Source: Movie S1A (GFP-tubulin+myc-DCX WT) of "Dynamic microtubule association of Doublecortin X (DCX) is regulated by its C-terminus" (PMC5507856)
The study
The authors use fluorescence recovery after photobleaching (FRAP) in living cultured cells to study how the microtubule-associated protein Doublecortin X (DCX) and tubulin exchange on microtubules.

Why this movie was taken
It belongs to a control set in which tubulin itself is followed, with or without DCX. COS-1 cells (monkey, fibroblast-like, no endogenous DCX) express GFP-α-tubulin (green, the only visible marker) together with full-length myc-tagged DCX, which is not fluorescent. No drug is mentioned for this condition. Single panel, confocal, 63x objective, 37 °C. In the protocol, ten images are taken first, then a small region containing microtubule structures, such as a thick microtubule bundle, is bleached (1 s, full laser power), then imaged every 3 s for 60 s. The file has 60 frames, so how these match the stated times is unsure. No clock or scale bar is visible in the frames supplied.

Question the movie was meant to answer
What happens to GFP-tubulin fluorescence in the bleached region over time when DCX is also expressed?

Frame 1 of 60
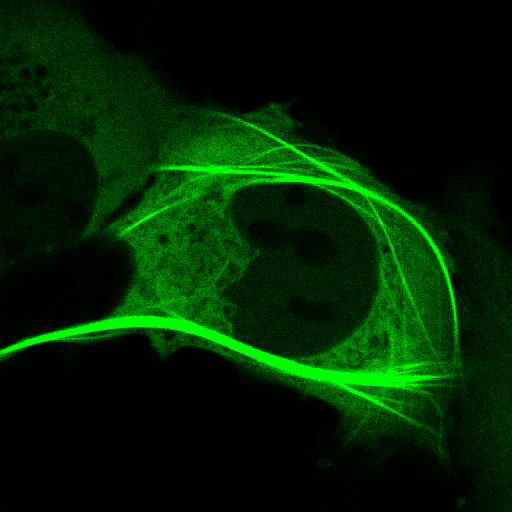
This COS-1 cell holds its GFP-tubulin in two pools: free αβ-dimers, which fill the cytoplasm as a haze broken by dark organelles and are largely kept out of the nucleus, and dimers locked into microtubule polymer. Fibroblast-like cells usually spread single microtubules outward from near the nucleus, and these grow and shrink at their ends. Here much of the polymer is gathered into bundles instead. One very thick cable runs beneath the nucleus, continues into a thin extension and splays into finer strands at its other end, while thinner bundles arch over the nucleus and follow the cell edge. This fits DCX, which in other work binds between protofilaments, stabilises the lattice and promotes bundling. The myc-DCX is invisible, though, so its presence is inferred. The neighbouring cell shows mostly diffuse tubulin in this plane, perhaps because it expresses little DCX.

Bleaching will test how quickly tubulin in the polymer is replaced. Free dimers diffuse within seconds, but a lattice dimer is normally exchanged mainly as microtubule ends grow or shrink, so a bundle should refill only as fast as its microtubules turn over. No bleached gap is evident yet, so this looks like the pre-bleach state. The thickest cable appears near detector saturation, which could mask small changes in its tubulin content.

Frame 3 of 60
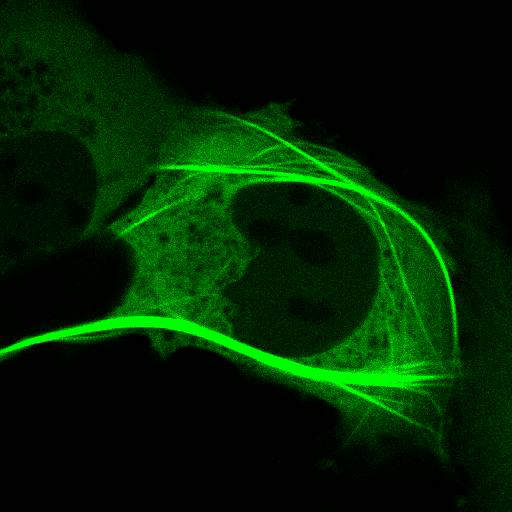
The cell's two kinds of microtubule array are behaving differently. The thick cable and the main bundles over the nucleus keep their course and brightness, while the fine strands beside them shift. Near the upper cell edge, a thin strand bends into a tighter arch over these three frames, and the strand flanking the nucleus becomes more curved where it leaves the bundle. Single or sparsely grouped microtubules bend easily, so motors, actin flow or passing organelles probably push them about. Many microtubules held side by side would resist the same forces. The dark organelles in the cytoplasm also change arrangement, which shows a living, active interior. A faint strand now visible just above the cable could have grown there, but may equally have moved into the focal plane.

No bleached gap has appeared, so this is still the baseline. A steady bundle does not mean its dimers are not exchanging: replacing one GFP-tubulin with another leaves no visible trace until some are bleached.

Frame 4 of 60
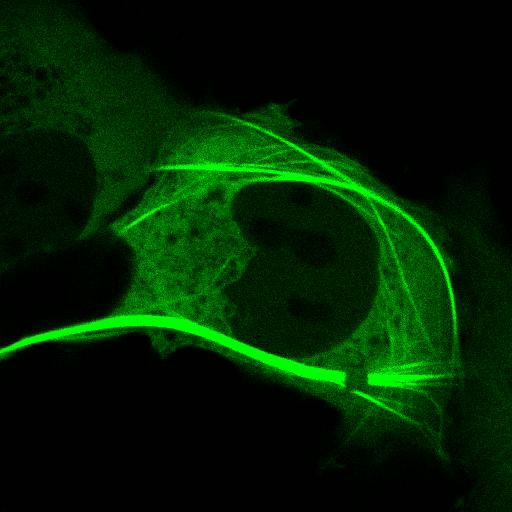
The laser has now erased GFP fluorescence from a short stretch of the thick cable, just before it splays into finer strands, along with the root of the side bundle that branches there. The tubulin is probably still in place with its fluorophores destroyed: both flanking segments keep their line and the strands beyond stay where they were, with no recoil or fraying to suggest a cut.

The gap is dim but not black, close to the nearby cytoplasm, and that cytoplasm has itself dimmed: by about a fifth beside the gap, less with distance, and hardly at all far away. Such a graded halo is what free dimers would leave by diffusing while the laser was on, bleached ones moving out and fluorescent ones moving in. Some unbleached or out-of-focus signal could also contribute to the gap. The polymer signal has not returned, and the gap's abrupt edges mean that marked and unmarked lattice have not visibly mixed along the cable. This is the starting point for recovery, too early to judge turnover. Elsewhere, the fine strands near the upper edge keep rearranging, so the cell remains active.

The bleach comes after three frames rather than ten, so this file does not follow the stated protocol frame for frame.

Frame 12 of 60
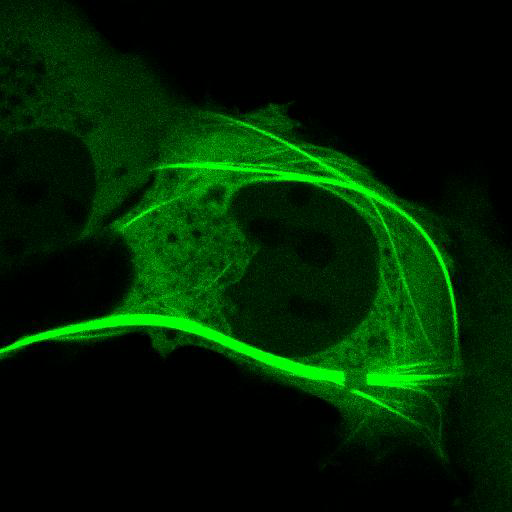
Two tubulin pools are separating by speed. Free dimers are still evening out: the gap's interior brightens by about a third from its first bleached value, mostly within the first few frames, while the dimmed cytoplasm beside the gap climbs back toward its starting level. The cable's polymer signal does not follow, and the interior levels off near cytoplasmic brightness. If frames are 3 s apart, this covers about 24 s, so the missing step is probably incorporation into polymer, because few microtubule ends are growing through this stretch. The gap is nearly as wide as before and its edges stay fairly abrupt, so no large-scale sliding of bundled microtubules is visible. DCX stabilisation and crosslinking could explain both, but without a DCX-free cell this movie cannot assign the cause, and a short wait limits recovery even on ordinary microtubules. The side bundle's bleached root is still clearly interrupted.

The cell is still active around this static cable. Fine strands near the upper edge rearrange, the strand flanking the nucleus bends, and dark vesicles or organelles in the cytoplasm shift, so the lack of recovery is unlikely to reflect a generally arrested cell.

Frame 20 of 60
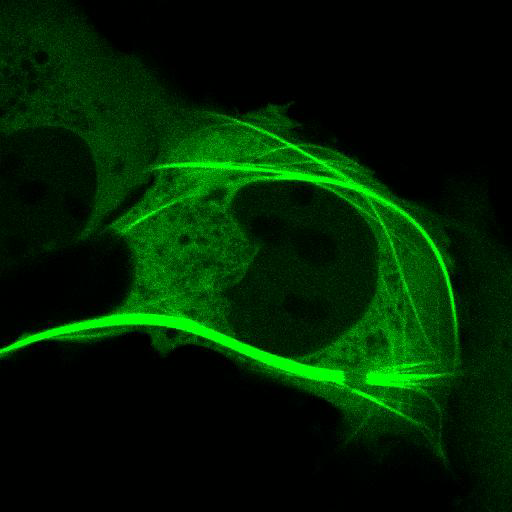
The thick cable and its side bundle now begin to differ. The cable still holds its bleached tubulin: the gap's interior stays close to cytoplasmic brightness, about 48 s after bleaching if frames are 3 s apart, which strengthens the case for slow subunit replacement. The side bundle's root instead refills steadily, from about a tenth to a third or more of its lost signal, and a dim bridge starts to rejoin it to the cable. Microtubules growing through the bleached root could restore it, as could fluorescent segments sliding in or a small shift of the branch. The cable gap also narrows slightly, almost wholly because its edge on the splayed side creeps inward and softens, so a few fluorescent ends may be entering from there by growth or sliding.

The finer microtubules change on the same timescale. A thin strand beside the nuclear indentation first appears longer, then fades until it can hardly be made out. It may have depolymerised, since single microtubules can shrink within seconds, but it could also have left the focal plane. Near the upper edge, a fine strand bows into an arch crossing the oblique bundle, probably pushed by cytoplasmic forces.

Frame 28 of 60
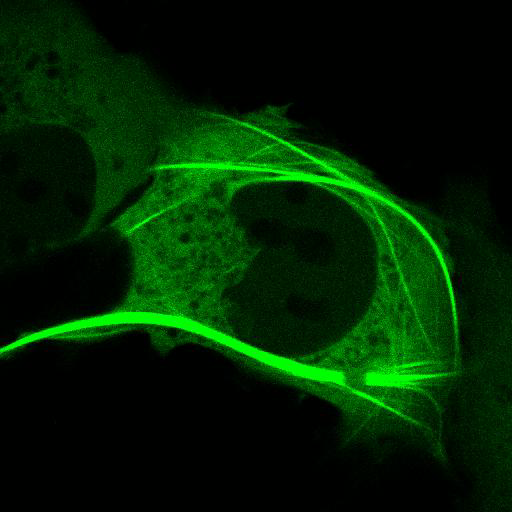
The side bundle keeps regaining fluorescence while the thick cable does not. Its root now shows a continuous line reaching back to the cable, with nearly half of the lost signal returned. A gradual rise over many frames fits a few microtubules growing through the bleached stretch with fluorescent dimers, although sliding of neighbouring segments or a small shift of the branch could contribute. In the cable, the gap's interior stays near cytoplasmic brightness, about 72 s after bleaching if frames are 3 s apart. The gap is by now about a tenth narrower than when fresh, because its edge on the splayed side has crept inward while the opposite edge has held. The fine strands of the splay have not moved with that edge, so the splayed segment is not simply sliding as a block; a subset of microtubules growing or sliding into the gap is possible.

Around these bundles, the cytoplasm keeps reorganising. Beside the nucleus, more round organelles that exclude tubulin become distinct, probably vesicles moving into the focal plane, though swelling is possible. The thin bundle at the opposite cell edge straightens slightly, and the fine arch near the upper edge shifts. At the nuclear indentation a faint strand is visible, lying at a flatter angle than the earlier one.

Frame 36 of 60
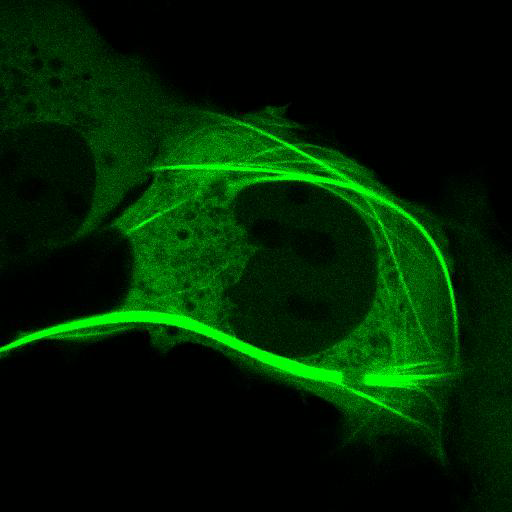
The cable still does not visibly replace most of its bleached tubulin, about 96 s after bleaching if frames are 3 s apart: the gap's interior stays near cytoplasmic brightness and far below its flanks. Over this interval both edges move slightly the same way, toward the cell's thin extension, with little change in gap width, while the nucleus hardly moves. On the extension side, the cytoplasm and cell margin shift in the same direction and the cable bows inward, so that segment is probably carried or bent with the cell. The splay's fine strands stay put, so the whole cable is not moving as one rigid rod. The inward creep of the splay-side edge may therefore include growth or sliding of some microtubules. The side bundle's root continues to brighten slowly and has regained roughly half its lost signal.

In the cytoplasm beside the nucleus, fine strands come and go. One near the indentation becomes longer and clearer, then a faint straight strand is seen closer to the cable instead. This could be a growing or shrinking microtubule, one being displaced, or different ones crossing the focal plane. Several round organelles there become less distinct while one stays prominent, which favours movement through the focal plane over the swelling considered earlier.

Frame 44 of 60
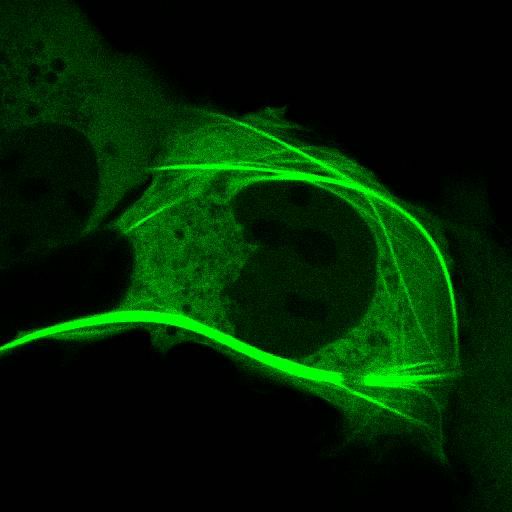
Most of the cable's microtubules still hold their bleached dimers, about 120 s after bleaching if frames are 3 s apart, which is twice the stated recovery period. The gap remains near cytoplasmic brightness, but its two edges differ. The extension-side edge stays steep, whereas the splay-side edge has become softer and tapered, and both continue their slow drift toward the extension. A tapered edge is what would appear if individual microtubules reached different distances into the gap, by growing or by sliding past their neighbours; a tilt or refocusing of the splayed end could mimic it. Slow turnover of the bulk remains the simplest reading, with DCX a probable but untested cause. The side bundle's root is now continuous with the cable, with a little over half its lost signal regained and only a small further rise.

The rest of the cytoplasm stays mobile. The faint strand near the cable beside the nucleus fades within the first few frames, through shrinkage or loss of focus. Fine strands in the arch near the upper edge and on the far side of the nucleus change course, while the main bundles over the nucleus largely keep theirs. In the neighbouring cell, several tubulin-excluding vesicles draw closer together, so intracellular movement continues there too.

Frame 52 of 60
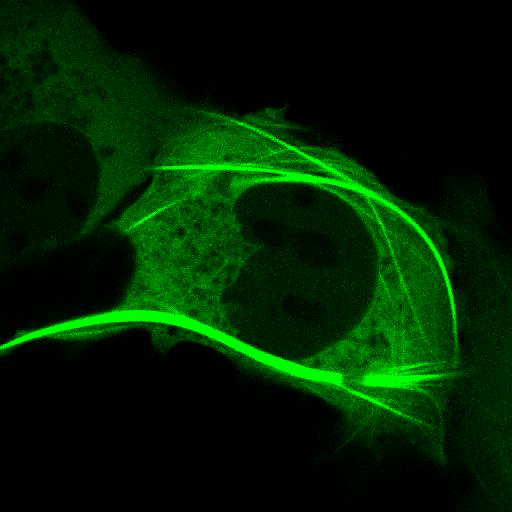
Most of the cable's microtubules still keep their bleached tubulin, about 144 s after bleaching if frames are 3 s apart. The gap holds the width it had reached, its interior is close to cytoplasmic brightness, and neither edge moves measurably over this interval; the splay-side edge stays tapered. Free GFP-tubulin is plentiful around the cable, so supply is unlikely to be limiting; the slow step is probably incorporation into this stable polymer. The side bundle's root has reached a plateau somewhat above half of its lost signal, which suggests that a faster-renewing fraction has recovered and the remainder is as persistent as the cable, if the earlier refilling was turnover.

Fine microtubules again change without the main bundles following. At the nuclear indentation, a faint strand becomes distinct partway through the interval and then changes angle, while the local nuclear outline alters slightly. Recurrence at this site favours one or a few microtubules bending or moving through focus there, though growth is possible. Thin strands also become clearer in the protrusion below the side bundle, by growth or by entering the focal plane. In the neighbouring cell, the vesicle cluster becomes less distinct as its members move or leave focus.

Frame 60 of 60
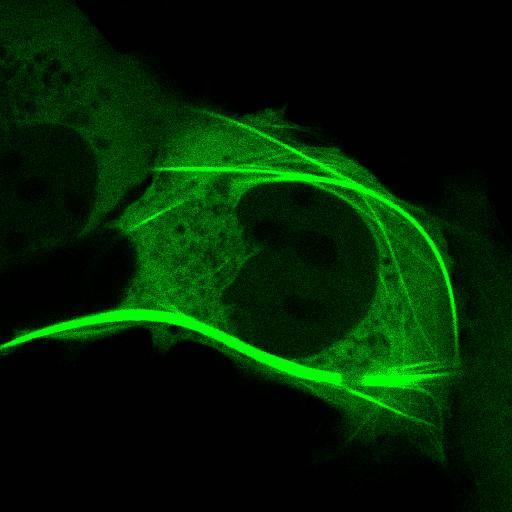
The cable reaches the end of the movie with most of its bleached tubulin unreplaced, about 168 s after bleaching if frames are 3 s apart. The gap's interior is only modestly brighter than when the free dimers had settled, and part of that may be spill from its softened edge. The gap is about an eighth narrower than when fresh: the splay-side edge has advanced by roughly a quarter of the gap's original width, and the other edge has retreated by about half as much. The bulk of the bundle therefore exchanged few dimers, but some fluorescent polymer probably entered from the splay side by growth or sliding. The side bundle's root stays on its plateau, with somewhat over half of its lost signal back. DCX may contribute to the cable's persistence by stabilising and crosslinking it, but this one cell cannot show that.

The finer array stays mobile to the end. At the nuclear indentation, the faint strand changes angle and the thin wedge of cytoplasm pointing into the nuclear outline lengthens slightly, returning to about the reach it had at the start; a microtubule may be pressing there, though a focus change could look similar. In the neighbouring cell, tubulin-excluding vesicles become distinct again, supporting movement through focus.

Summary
This COS-1 cell keeps GFP-tubulin as free dimers in the cytoplasm and as microtubule polymer, much of it gathered into bundles, as expected if DCX is present. Free dimers diffuse quickly, whereas lattice dimers are replaced mainly when microtubule ends shrink and regrow. In frames 1–3 the thick cable held steady while finer strands bent. By frame 4 the laser had bleached a short stretch of the cable and the root of its side bundle, without visible recoil or fraying. The gap was already close to the nearby cytoplasm, which was itself dimmed in a halo that faded with distance and largely refilled by frame 12, as diffusing free dimers would do. Through frame 60, about 168 s later if frames are 3 s apart, most of the cable's polymer signal did not return. The gap narrowed by about an eighth, because its splay-side edge crept inward and softened more than the opposite edge retreated. The side bundle's root refilled gradually to somewhat over half of its lost signal, levelling off after about frame 43. Fine strands and vesicles kept moving, so the cell remained active.

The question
GFP-tubulin in the bleached cable shows a quick partial return that probably represents free dimers, then little polymer recovery: the later rise in the gap's interior is at most about 15% of the polymer signal lost, and an accurate fraction is impossible because the cable is saturated. Frame 1 shows the intact cable, frame 4 the fresh gap, and frames 28, 44 and 60 its persistence and slight narrowing. Most bundled microtubules therefore exchange few dimers over about 168 s, although growth or sliding of a subset from the splayed side is not excluded, and the thinner side bundle recovers much more. The movie answers the question for this cable but only partly overall, since it shows one cell with uncertain timing. In the paper's DCX-free GFP-tubulin file, a bleached spot regains most of its signal within the movie, but that spot lies in fine network with much free tubulin and no thick cable, so the contrast cannot be credited to DCX alone.

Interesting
1. The side bundle's root is interrupted in frame 4, bridged dimly by frame 20 and continuous from about frame 28. A few microtubules probably regrew through it, implying faster turnover in a thinner bundle. That it refilled is fairly certain; the cause is not, since sliding or a shift of the branch could contribute. Bleaching thin and thick bundles in z-stacks, with labelled EB1 marking growing ends, would test this.

2. The gap's splay-side edge advances toward the thin extension by about a quarter of the gap's width and becomes tapered, while the splay's fine strands do not move with it. The opposite edge retreats about half as far, along with the cell margin there, as the cable's arch bows inward. The unequal movement is fairly certain; that some microtubules grow or slide into the gap is a guess. Several bleached marks along the cable, with EB1 labelling and motor or actomyosin inhibitors, would separate growth, sliding and bending.

3. Strands repeatedly appear at the nuclear indentation, where a wedge of cytoplasm points into the nuclear outline from the first frame, shortens slightly from about frame 30 and lengthens again by frame 60. Microtubules may deform the nucleus, but confidence is low because focus could change. Three-dimensional imaging with a lamin marker, before and after nocodazole, would test this.

